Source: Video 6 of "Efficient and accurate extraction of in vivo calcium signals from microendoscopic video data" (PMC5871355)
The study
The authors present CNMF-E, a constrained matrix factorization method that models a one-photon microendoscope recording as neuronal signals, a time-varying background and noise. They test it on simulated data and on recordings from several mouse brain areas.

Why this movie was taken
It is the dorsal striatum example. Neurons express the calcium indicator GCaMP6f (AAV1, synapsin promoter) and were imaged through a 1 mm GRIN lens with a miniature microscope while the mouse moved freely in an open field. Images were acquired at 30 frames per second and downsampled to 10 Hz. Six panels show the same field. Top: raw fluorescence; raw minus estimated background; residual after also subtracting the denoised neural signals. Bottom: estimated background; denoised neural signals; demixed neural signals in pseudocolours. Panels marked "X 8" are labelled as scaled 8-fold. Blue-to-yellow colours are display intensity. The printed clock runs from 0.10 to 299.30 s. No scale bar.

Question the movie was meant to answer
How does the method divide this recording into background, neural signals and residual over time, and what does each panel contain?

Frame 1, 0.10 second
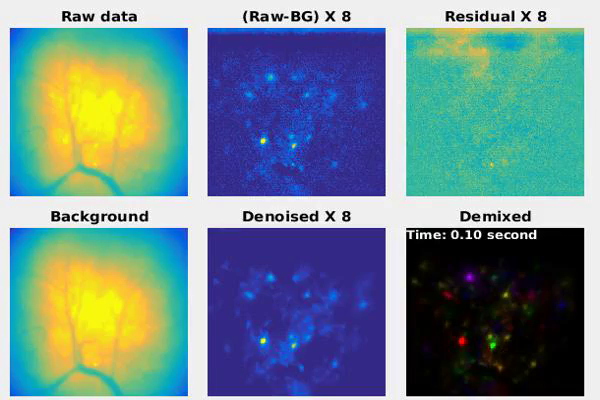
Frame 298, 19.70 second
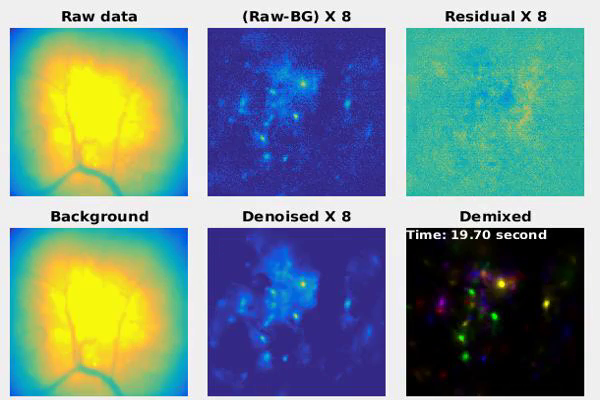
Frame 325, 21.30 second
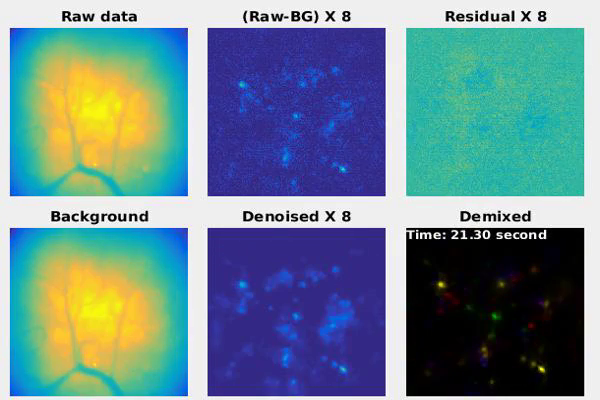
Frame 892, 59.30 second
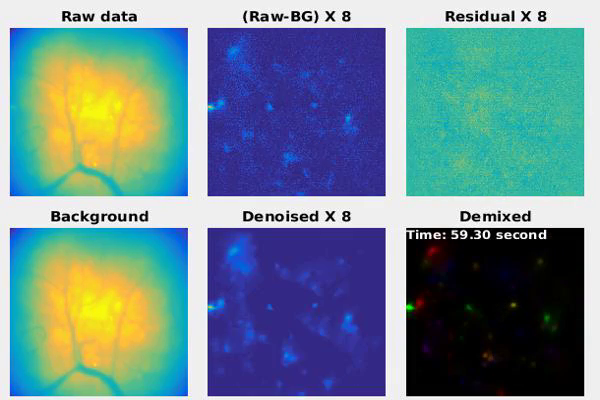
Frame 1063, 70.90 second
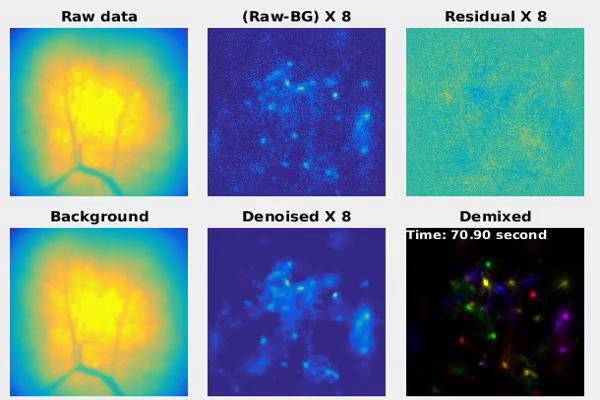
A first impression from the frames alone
Two well-separated neurons fire together far more often than chance. From the notes: both are active in 30 sampled images, against about 7 (at most 15) when one trace is shifted in time. Examples are at 0.10, 70.5, 108.1 and 227.3 s. The cells are too far apart for simple soma overlap, and they recur with changing companions. Inference: they share a cortical or thalamic input, or belong to a recurring ensemble that is not spatially compact. Known background: striatal co-firing is usually described as strongest between near neighbours, so a strong distant pair is worth testing. The pair was picked out of many possible pairs, so the significance needs correction.

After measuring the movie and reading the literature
Two distant striatal neurons repeatedly light up together
In one five-minute mouse striatum recording, two neurons about 0.2 mm apart light up together about two to five times more often than chance, the strongest distant pair of some 7,000 in most but not all of the tests used; what links them is untested.

Two bright cells in this striatal recording tend to light up together. One (A) lies near the upper left vessel, the other (B) above the left branch of the vessel fork, roughly 220 micrometres apart by the scale bar of Figure 1A.

The evidence against comes first. Plain correlation does not survive correction for all pairs (p = 0.35), and capping each trace at its 98th percentile just misses (p = 0.06). Sources with only a few large events inflate that null. The other eight of ten trace forms pass (p 0.003-0.030). Since I changed the form after a failure, I added a held-out test. Choosing sources and pairs in one half only, with capped or binary traces, A and B rank first or second of 7,363-7,908 distant pairs, then first in the other half, in both directions. Plain and rank forms place them lower, though each still exceeds its own shifted-trace null.

In the full movie the traces correlate at 0.50-0.54, against a shift maximum of 0.18, with 2.0 to 5.2 times the expected joint frames depending on threshold. Raw grey pixels of Video 1, the same recording without demixing, give 0.48. Regressing background leaves 0.46, and removing twenty population components leaves 0.47. Frame shifts are tiny and unrelated. No distant pair passes in the simulation, though its thresholds are higher. A is active in only 26 of 57 B-active frames, so these are two cells.

Company is less certain. Of 26 joint frames, in 19 episodes, two right-edge spots were active in 16 and 9, against about 2.6 expected. They were picked from the same data, and links among companions are weak. I therefore claim one pair, with possible companions, and no general rule: of the ten best distant pairs in a half, only 0-5 exceeded their own null in the other.

The cause is untested. Shared input, shared motor tuning or a shared interneuron class all fit; there is no behaviour track, label or second session. The footprints do not favour one class, as A has a broad halo and B is compact.

The source paper does not discuss this in the passages read. Figure 6A highlights a cell at B's position, so Figure 6B probably plots B alone; Figure 1 shows another cell. The closest paper I opened, PMC11057506, found near-zero, distance-independent correlations and linked movement-onset covariation to behaviour. Our field agrees on average. What remains new is one strong tail pair in one animal over five minutes.

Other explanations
1. Selection from many pairs: about 5%. For it: uncapped p = 0.35 and cap-98 p = 0.06, and form chosen after failure. Against: 8 of 10 forms pass; held-out half confirms in both directions. The paper has 692 components, I tested 125; hypergeometric p 5.6e-14 ignores autocorrelation.
2. Shared background or leakage: about 4%. For it: r with mean background is 0.11-0.13 for both. Against: 0.46 after local and global regression; absent at nearby points.
3. Motion or focus: about 2%. In-plane shifts tiny and unrelated; axial motion not measured.
4. Demixing artefact: about 2%. Pair present in Video 1 without demixing; simulation has no passing far pair.
5. One cell with long processes: about 2%. Each often active alone.
6. General population bursts: about 5%. For it: active fraction of other sources is slightly higher on joint frames (0.117 against 0.100). Against: r 0.47 after 20 components removed.
7. Shared interneuron class, a specific form of the best reading: about 10%. For it: both have many events (32 and 34, 91st-92nd percentile). Against: A's halo is broad (90th percentile), B's compact (11th). No label.
8. Transient shared behaviour only, no special circuit link: included in the best reading, cannot be separated without tracking.

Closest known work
Nearest opened: PMC11057506 (passages). Same: dorsal striatum, GCaMP6f, microendoscope, CNMF-E, freely moving mice; mean pair correlation near zero and independent of distance, as here (far-pair mean about 0.005). It attributes covariation around movement onset to variability in behaviour, which would also serve here. Differs: sparse expression; it shows distance-binned averages and a distribution over 21,427 pairs, with no individual strong distant pair in the passages read. Left as new: only this one pair's strength and its survival across halves.
It cites Barbera 2016, Parker 2018 and Shin 2020 for correlations that fall with distance (not opened).
PMC6338468 (abstract only): cholinergic somata and neuropil synchronise; labelled cells, unlike ours.
PMC3760072 (abstract only): electrode correlations of interneurons with projection neurons.
PMC12590872 (abstract only): action ensembles of labelled projection neurons, head-fixed.

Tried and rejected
Uncapped Pearson with an all-pairs maximum null: fails; sparse one-event sources dominate the null. Cap at the 98th percentile: p 0.060, fails. Capped 85-95, binary 80-95 and rank forms: pass (p 0.003-0.030). Because I changed the form after a failure, I added a held-out half test and a sweep of ten forms, all reported.
Video 6 raw panel: weak (0.22), coarse near-saturated colour; Video 1 used instead.
Five-cell ensemble: rejected as stated, since companions are weakly linked to each other and the mid cell rests on few events.
Correction to my earlier draft: the second right-edge spot's trace was taken at (171,75), not (158,71), and the first at (158,54), not (162,52), because the nearest detected sources were over 4 px away.
Lead or lag: not resolvable at the kept sampling.

